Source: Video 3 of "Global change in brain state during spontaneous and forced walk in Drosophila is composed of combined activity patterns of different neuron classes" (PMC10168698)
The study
The authors fix the head of an adult female fly to a holder, open the back of the head for optical access, leave the legs free to move on a small ball, and record calcium across the whole brain with fast light field microscopy while filming behaviour.

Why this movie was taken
It is part of a set imaging one neuromodulator class at a time. Here Tdc2-Gal4 drives the calcium sensor GCaMP6 (6s according to the methods table) in octopaminergic neurons. Left panel: brain activity in greyscale, which the methods describe as a maximum projection of the fluorescence change (ΔF/F) volumes; brighter means a larger calcium signal relative to baseline. Right panel: the simultaneous infrared camera view of the fly's body and legs on the ball. Playback is accelerated; the frame rate of this recording is not given (Tdc2 flies were recorded at 2, 5 or 20 Hz). Whether the ball is air-supported or Styrofoam is not stated. No scale bar or clock is visible.

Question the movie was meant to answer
Does calcium in octopaminergic neurons vary with what the fly is doing, and if so, how and where in the imaged brain?

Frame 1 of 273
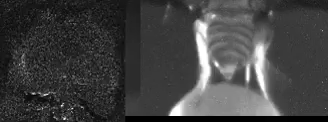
The system is a small population of neuromodulatory neurons in an awake fly whose legs are free to turn a ball. Tdc2 encodes the neuronal tyrosine decarboxylase that makes tyramine, the precursor of octopamine, so Tdc2-Gal4 labels octopaminergic neurons and some that may release mainly tyramine. In other work the line marks about 137 brain cells, whose branches nevertheless cover much of the central brain and the optic lobes (PMC6192984). Octopamine acts through G-protein-coupled receptors to adjust arousal, sensory gain and locomotion. When the neurons fire, calcium enters and GCaMP6 brightens; 6s decays slowly, so brief firing is smeared in time. The experiment asks whether this calcium follows behaviour, and whether it does so across the brain or only locally.

At this moment most of the brain shows only faint grain, but one lateral margin is somewhat brighter than the tissue beside it, so some Tdc2 arbours may already be active. Brighter specks and a paired bright-dark streak lie along one edge of the brain; that pairing suggests slight tissue displacement. The fly, viewed from behind its banded abdomen, has its hind legs extended toward the ball, and a leg on one side is blurred, so it is probably stepping rather than standing.

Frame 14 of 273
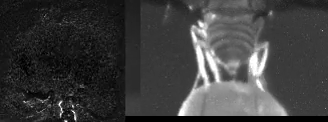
The fly is stepping through most of this interval, and calcium in the Tdc2 neurons falls when the stepping pauses. The legs take up new positions at every step and the ball's outline shifts; near the end the legs on one side hold nearly still while the other side still adjusts.

During the stepping, Tdc2 neurites show a weak GCaMP6 rise along the lateral brain margins, clearer on one side, with a thin band near the midline. It weakens briefly while the legs are still moving, returns, and then fades over a few frames as the legs settle. By the end a zone across both sides and the midline is slightly darker than the surrounding tissue. Octopaminergic arbours may be active as the fly moves and quieter when it pauses, but the brief dip during stepping keeps the link tentative.

The sharp, wiry lines now bordering the midline at one edge of the brain look different: thin, paired with dark gaps, and brightest as the glow disappears. They probably reflect tissue displacement, perhaps around the oesophagus, rather than firing.

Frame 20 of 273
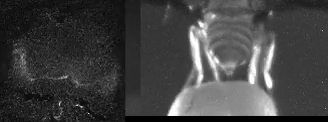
The Tdc2 neurons recover from their brief dim state and then brighten together as the fly returns to walking. As the first legs step again, a mark on the ball creeps away from the abdomen, toward the camera, the direction expected if the fly is pushing itself forward, and the dim zone starts to fill within a frame or two. The mark then moves much further and is soon lost from view, while GCaMP6 signal rises above its surroundings along one lateral margin, in a thin band reaching across the midline and more weakly on the other side.

This favours the tentative link to walking. The visible glow comes late mainly because the signal climbs from a lowered level, so no threshold in vigour is needed, although calcium does climb faster as the steps grow larger. One bout cannot show whether the neurons drive walking or follow it. In other work, octopamine raises the responses of visual motion neurons, much as locomotion does (PMC3810598), and octopaminergic neurons support the raised locomotion of starved flies (PMC5042652).

The wiry midline lines change shape at the same time, so the brain probably shifted. That could sharpen the thin band, but explains the broad lateral glow less well.

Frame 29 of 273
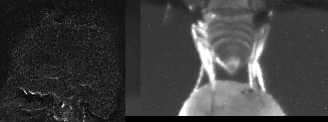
The Tdc2 neurons return toward baseline as the fly stops walking. At first the legs are still stepping, and GCaMP6 signal climbs along both lateral margins and in the thin band across the midline. It is strong on both sides when the legs take up their new stance. From then on the ball's dark mark stays almost in place and the legs make only small adjustments, while the lateral glow and the band fade together over a few frames until little remains.

Firing probably fell near the stop, with the slow clearance of calcium from 6s leaving the tail. This strengthens the link to walking, although one stop cannot say whether octopamine release ends the bout or simply falls with it.

The jagged bright-dark lines near the brain's edge change with the new stance, then persist as the glow disappears. They therefore probably report displaced tissue, and the band, fading with the glow, looks more neuronal than I allowed earlier.

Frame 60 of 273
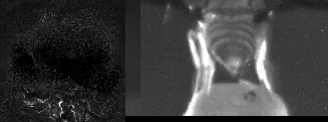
The Tdc2 neurons fall below baseline during a long stand. The fly holds its stance apart from a few small leg adjustments early on, while the ball's mark stays almost in place. First one lateral region loses its grainy signal, then a broad band on both sides and across the midline goes nearly black. It deepens for about twenty frames after the stop and then stays dark until the fly moves again. Because this is a maximum projection, ΔF/F must have dropped through the whole depth there. The neurons probably fire tonically, and rest lowers that firing; the dip looks so deep partly because the baseline likely includes active periods. Much of the zone sits at the black limit of the display, so its true depth, and whether calcium had stopped falling, cannot be read. The faint grain I called baseline earlier was not their lowest level.

Midline lines also flare while the fly stands, so tissue shift or defocus may contribute, though the dark zone is broad and roughly bilateral.

At the end the legs swing again and the mark slides away from the abdomen. The dark zone starts to fill on both sides within a frame or two of the first step. Calcium is thus already rising with the first movement, though still from so low a level that nothing yet glows.

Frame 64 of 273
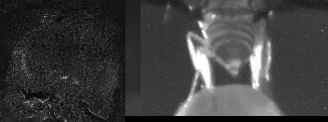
The Tdc2 neurons climb out of their rest-associated dip as the fly goes into a new walking bout. The legs change position at every step, and the ball's mark moves away from the abdomen, then out of view. The broad dark zone meanwhile fills in over a few frames, until the grain is nearly even. Only then does GCaMP6 signal rise above the surroundings along one lateral margin, more weakly along the other, with small bright spots near the midline.

The climb is steady and continues the one that began with the first steps, so these cells follow walking promptly and need no threshold in vigour. The glow appears a few frames into the bout because calcium has to climb out of the dip first. Tonic firing probably resumes and then increases, with slow 6s summing it over successive frames.

Some midline lines fade too, so returning tissue may help fill the dip. But the dip is mostly gone while those lines remain bright, and settling tissue explains the new lateral glow poorly.

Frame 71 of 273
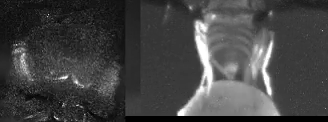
The Tdc2 neurons keep building calcium as the fly goes on walking. The legs take up a new configuration at every step, at times with one blurred as it swings outward, and GCaMP6 signal climbs along both lateral margins. It then brightens sharply there and in the thin band near the midline, with a weaker, diffuse rise between them. Repeated firing probably adds calcium faster than the cells clear it, and slow 6s smooths this into a ramp. The lateral signal may lie in octopaminergic arbours of the optic lobes, where other work links octopamine to higher visual gain during locomotion, but the anatomy here is not resolved.

The early climb happens while the wiry midline lines barely change, so it is good evidence for neuronal activity. The later jump is less clean: those lines rearrange with it, so tissue shift may exaggerate the band. With the ball's mark out of view, I cannot tell whether calcium follows walking speed or the bout's duration.

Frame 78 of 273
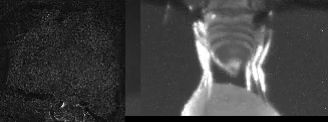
The Tdc2 neurons lose their calcium rise as the walking bout winds down, repeating the pattern of the earlier stop. GCaMP6 signal along both lateral margins and in the thin band near the midline is highest at the start of this interval. It declines gradually while the legs still change position but the ball turns less with each step. The fly then settles into a nearly fixed stance, and all three fade faster and together into even, dim grain. The slow decline followed by a faster one suggests that firing falls first with walking vigour and then drops at the stop, with calcium clearance and 6s kinetics leaving the tail. One leg is briefly repositioned late in the stand, yet calcium keeps falling, so a small adjustment does not visibly recruit these cells.

The wiry midline lines rearrange while the glow is still strong, then hold their shape as it disappears. The band outlasting that shift weakens my suggestion that displacement exaggerated it.

Calcium has returned to about the level of the surrounding grain, without the broad dark dip of the long stand; that deeper drop may need more time at rest.

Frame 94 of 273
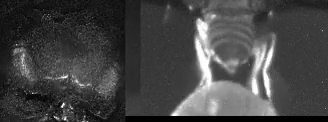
The Tdc2 neurons go through a partial cycle, dimming during a pause and then rising strongly as walking resumes. While the fly pauses with repeated leg adjustments and slight ball movement, one lateral region turns dark and deepens over several frames; the rest of the brain dims only a little. Either the pause is too short for the full, bilateral dip, or the continuing leg movements sustain some firing elsewhere. Tonic firing in the dark region has probably fallen.

The legs then move vigorously, blurring at first, and the ball's surface pattern changes. Calcium starts to climb with the first large steps: the dark region fills, then both lateral margins and the thin band across the midline brighten, with a weaker diffuse rise between. The formerly dark region becomes one of the brightest, so the same octopaminergic arbours may be modulated in both directions.

The midline lines flare together with the early climb, then change little while the glow keeps growing. Displacement therefore explains most of the glow poorly, though it may sharpen the band. Slow 6s and coarse sampling cannot show whether firing precedes or follows walking.

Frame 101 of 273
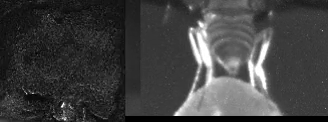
The Tdc2 neurons lose the strong calcium rise of the last bout as the fly stops walking. The ball's bright mark is already almost still while the legs on both sides are repositioned, so sustained walking has probably ended. GCaMP6 signal nonetheless stays high for a few frames along both lateral margins, in the thin midline band and in the diffuse zone between them, then fades everywhere to dim, even grain. This fits firing that drops near the stop, followed by calcium clearance and slow 6s decay. A brief persistence of firing would look similar.

During the fade the fly shifts its stance and the mark moves a short way from the abdomen, yet calcium keeps falling. A single small adjustment therefore does not visibly sustain these neurons, as at the earlier stop.

The bright-dark lines at the brain's edge persist while the band disappears with the glow, which favours a neuronal origin for much of the band. No broad drop below baseline has appeared yet.

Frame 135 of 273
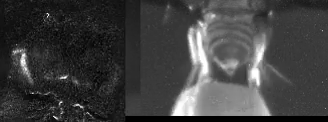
The Tdc2 neurons sink to a low state during a long stand, then recover and rise strongly when vigorous leg movement returns. With the legs and ball nearly motionless, one lateral region darkens first. A broad zone across both sides and the midline follows, deepens, and then stays about equally dark. Tonic firing has probably dropped, although much of the zone reaches the black limit of the display, so an apparent floor may hide a further fall. The bilateral spread supports my guess that the full dip takes longer rest than a brief pause allows.

The midline lines flare, fade and return while the dark zone persists, so tissue displacement alone explains the dip poorly.

Just before the visible legs move, the margin that darkened first fills very slightly and lines flare at the brain's edges. Body parts out of view may have started first, or the tissue shifted; this is too small to show that firing leads walking. The legs then blur with movement and the ball's outline changes. By the end the dark zone has mostly filled, and GCaMP6 signal is high along that same margin and in the midline band, but weak on the other side. The same arbours therefore probably carry both the fall and the rise. The asymmetry could reflect turning, focus or unequal displacement, since the brain-edge lines flare again.

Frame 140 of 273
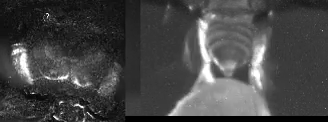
The Tdc2 neurons build calcium across much of the imaged brain as the fly keeps walking. The legs take up a new configuration at every step, sometimes blurring in swing, and the ball's surface pattern changes with them. GCaMP6 signal climbs steadily, first strengthening along the already bright lateral margin and in the midline band, which lengthens on both sides. The opposite margin, barely lit at first, then fills in, and a diffuse glow spreads through the central brain between them. Sustained firing summed by slow 6s probably produces this ramp. The diffuse part may be many fine arbours too thin to resolve, consistent with the wide branching known for these cells.

The wiry midline lines hardly change during most of the climb, so displacement explains it poorly. The second margin's catching up suggests that the asymmetry I noted was partly a difference in timing or gain, although that side stays dimmer. Sustained turning or unequal focus could still contribute.

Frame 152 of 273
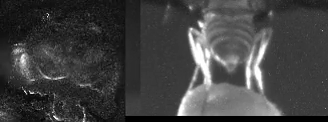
The Tdc2 neurons reach the end of their calcium climb while the fly is still walking, then lose it as walking stops. The legs keep stepping vigorously at first, and GCaMP6 signal along both lateral margins, in the midline band and in the diffuse central zone rises to its highest; the brightest margin partly reaches the display limit, so it may look flatter than it is. The decline starts when large steps cease: the legs on one side settle, those on the other make small adjustments for a few more frames, and the signal is already falling. It keeps fading after the last legs settle and the ball nearly stops. Firing has probably fallen with the end of stepping, with calcium clearance and slow 6s decay leaving the tail.

The dimmer margin sinks into the grain while the brighter one and half of the midline band remain visible. The two margins decline at similar proportional rates, so decay from a lower peak explains most of this, without a separate shut-off on each side. The midline lines rearrange during the fade, so displacement or focus may exaggerate part of the loss. No broad dip below baseline has appeared yet.

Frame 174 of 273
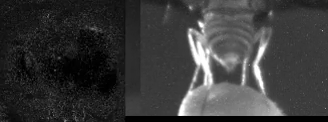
The Tdc2 neurons move from post-walking decay into another below-baseline dip while the fly stands. The remaining GCaMP6 signal along the brighter lateral margin and in the midline band fades over several frames. Meanwhile the margin that was dimmer during walking is already turning dark, and the dark zone then deepens and reaches the midline. One leg on that side is repositioned early in this deepening, but the ball stays put and calcium keeps falling, so a single adjustment again fails to recruit these cells.

Tonic firing has probably dropped. The formerly bright side still keeps a faint patch late in the stand, with only a small dark area beside it. Decay from a higher peak explains why that side fades later, but its signal is now levelling off, so a lasting difference between the sides, or a changed tissue position or focus, is more likely to keep the patch visible.

The midline lines flare briefly as the dark zone forms, then nearly vanish while it deepens and persists. This is the clearest evidence so far that the dip is not simply tissue displacement, although slow defocus remains possible.

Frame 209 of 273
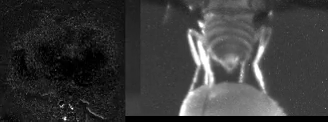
The Tdc2 neurons remain below baseline through this long stand, but the dip becomes more bilateral. On the side that was bright during walking, the dark zone extends from the midline into the medial brain, while the lateral margin keeps almost the same faint level beside a small dark crescent. The unchanged margin means that this is no longer decay from the last bout: firing may be falling in the medial arbours only, or the tissue may be shifting slowly.

On the side that darkened first, the outer part refills with dim grain while the legs stay planted and the ball hardly moves. A few small spots and a faint patch near the midline also stay brighter than the dark zone around them. Some firing may be recovering without walking, but slow tissue shift or defocus could also redistribute the darkness. The dip's exact shape is therefore weaker evidence than its persistence.

The fly is not wholly still: its abdomen tip changes shape and extends slightly, and one leg shifts a little late on. No broad calcium rise accompanies these movements, so abdominal motion alone does not visibly recruit these brain arbours. The midline lines flare at the end, probably through displacement, while the dark zone persists.

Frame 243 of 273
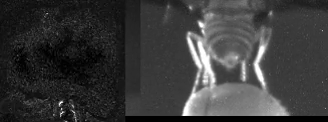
The Tdc2 neurons stay below baseline as the stand continues, although the dip becomes shallower early on. The broad dark zone across both sides and the midline regains some grain but never glows as in walking. Tonic firing is probably still low, perhaps recovering slightly.

A small, diffuse patch near the midline, faint before, brightens more than the rest as this shallowing begins, then fades while the shallower level largely remains. It is clear when the wiry midline lines are weak and fades as they flare, so displacement explains its appearance poorly, though the shift may have hidden it afterwards. A few octopaminergic or tyraminergic neurites may be briefly active without walking, so rest need not silence every cell equally.

The fly repeatedly shifts the lower part of one leg, its abdomen tip changes shape, most while the patch is bright, and the ball creeps slowly without a step. None of this is accompanied by the lateral glow of walking. Lines also flare at the opposite brain edge, suggesting a wider tissue shift that could contribute to the shallower dip.

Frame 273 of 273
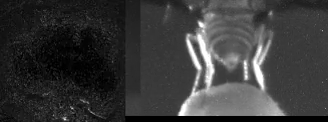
The Tdc2 neurons sink back into a deep, broad dip as the stand continues, so the slight recovery I suggested last time did not last. The dark zone across the midline deepens progressively and spreads into one lateral region. Tonic firing has probably fallen again, though slow defocus could help reshape the zone. The lines at the brain's edge flare, vanish, return and fade while the dip persists, so those displacements do not explain it.

The fly makes only small leg and abdominal movements until shortly before the end, when its legs take new positions and the ball's outline shifts. The legs then make only smaller adjustments. In the few frames that remain, the outermost part of one side and the medial brain beside it regain a trace of grain, while the other margin stays dark. Nothing like the fast bilateral climb of a walking bout appears, so a single adjustment fits best, and the trace may come from tissue shift, since lines flare with it.

Across the movie, octopaminergic calcium rises over much of the imaged brain during walking and falls during rest. This correlation does not show which causes the other.

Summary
Tdc2-Gal4 neurons release octopamine, and some probably mainly tyramine, through branches that reach much of the brain. Their GCaMP6 signal reports calcium, smoothed by slow sensor decay. No clock or frame rate is given, so times are frame numbers; about every tenth frame is a repeat, leaving 246 distinct samples.

Weak signals accompany stepping at the start (frames 1–10) and fade as it pauses (by 14). Calcium then rises during walking, peaks at 22 and fades after the stop by 29. In the long stand that follows, it falls below baseline, darkest from about 48 to 58, and starts to climb within a frame or two of the first step at 59. Further bouts bring peaks at 71 and 95, each fading as walking ends (78, 101). Another dip precedes the strongest rise (132–146), which falls from 147 as stepping stops. The fly then mostly stands until 273, and a broad dip forms, becomes shallower and deepens again.

Walking probably raises tonic firing and rest lowers it. Rises are strongest along the lateral margins and in a thin midline band, with a weaker diffuse glow between.

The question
Yes, calcium varies with behaviour, but its exact location stays open. It repeatedly rises in walking (frames 15–22, 59–71, 87–95, 132–146), fades after stopping (29, 78, 101, 152), and drops below baseline in longer rest (36–58, 106–131, 164–273). The climb starts within a frame or two of stepping and behaves like a running sum of recent movement with a memory of about five frames; movement leads calcium by three to four frames at the best match. Changes are broad but uneven. The lateral margins may be optic-lobe arbours, which Tdc2 cells do supply (PMC6192984), but the projection removes depth and no anatomy is marked. The same line also labels some antennal mechanosensory neurons (PMC6192984), so part of the signal could be sensory.

Tissue displacement contributes, but glow and dips often change while the displacement lines do not. In the companion recording of serotonergic (Trh) neurons, paired round brain regions dim during leg movement, so this setup does not simply brighten everything when a fly walks. Defocus remains possible without a calcium-insensitive control. This is one fly, and slow 6s with an unknown frame rate hides whether firing leads or follows walking.

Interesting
1. The dip is absent just after stops (78, 101), develops over roughly twenty frames of stillness (to about 48 and 119), and stays partial when the legs keep adjusting (80–86). Octopaminergic tone may decline with rest, perhaps marking falling arousal. The deepest parts reach the display's black limit, so further decline would be hidden. Moderately sure of the pattern, less of the cause, since slow defocus could mimic it. Test: co-express a calcium-insensitive red fluorophore, record the neurons electrically during long rests, and probe arousal with stimuli.

2. One lateral margin lights first and more strongly in the last bout (132–146), while both fade at similar proportional rates; the dimmer side then darkens first (by 164) and the sides stay unequal for tens of frames. They may be recruited differently, for instance in turning. Low confidence, since the brain also shifted at the onset of this bout. Test: compare left and right turns from ball rotation, with the same control fluorophore.

3. A small midline patch brightens during standing (211–224) and fades by 240, with a slight recovery of most of the brain, whereas single leg adjustments bring no broad rise. Some Tdc2 cells may act independently of walking. Low confidence, as it happened once, near a tissue shift. Test: image sparse split-Gal4 subsets while tracking legs, abdomen and proboscis.

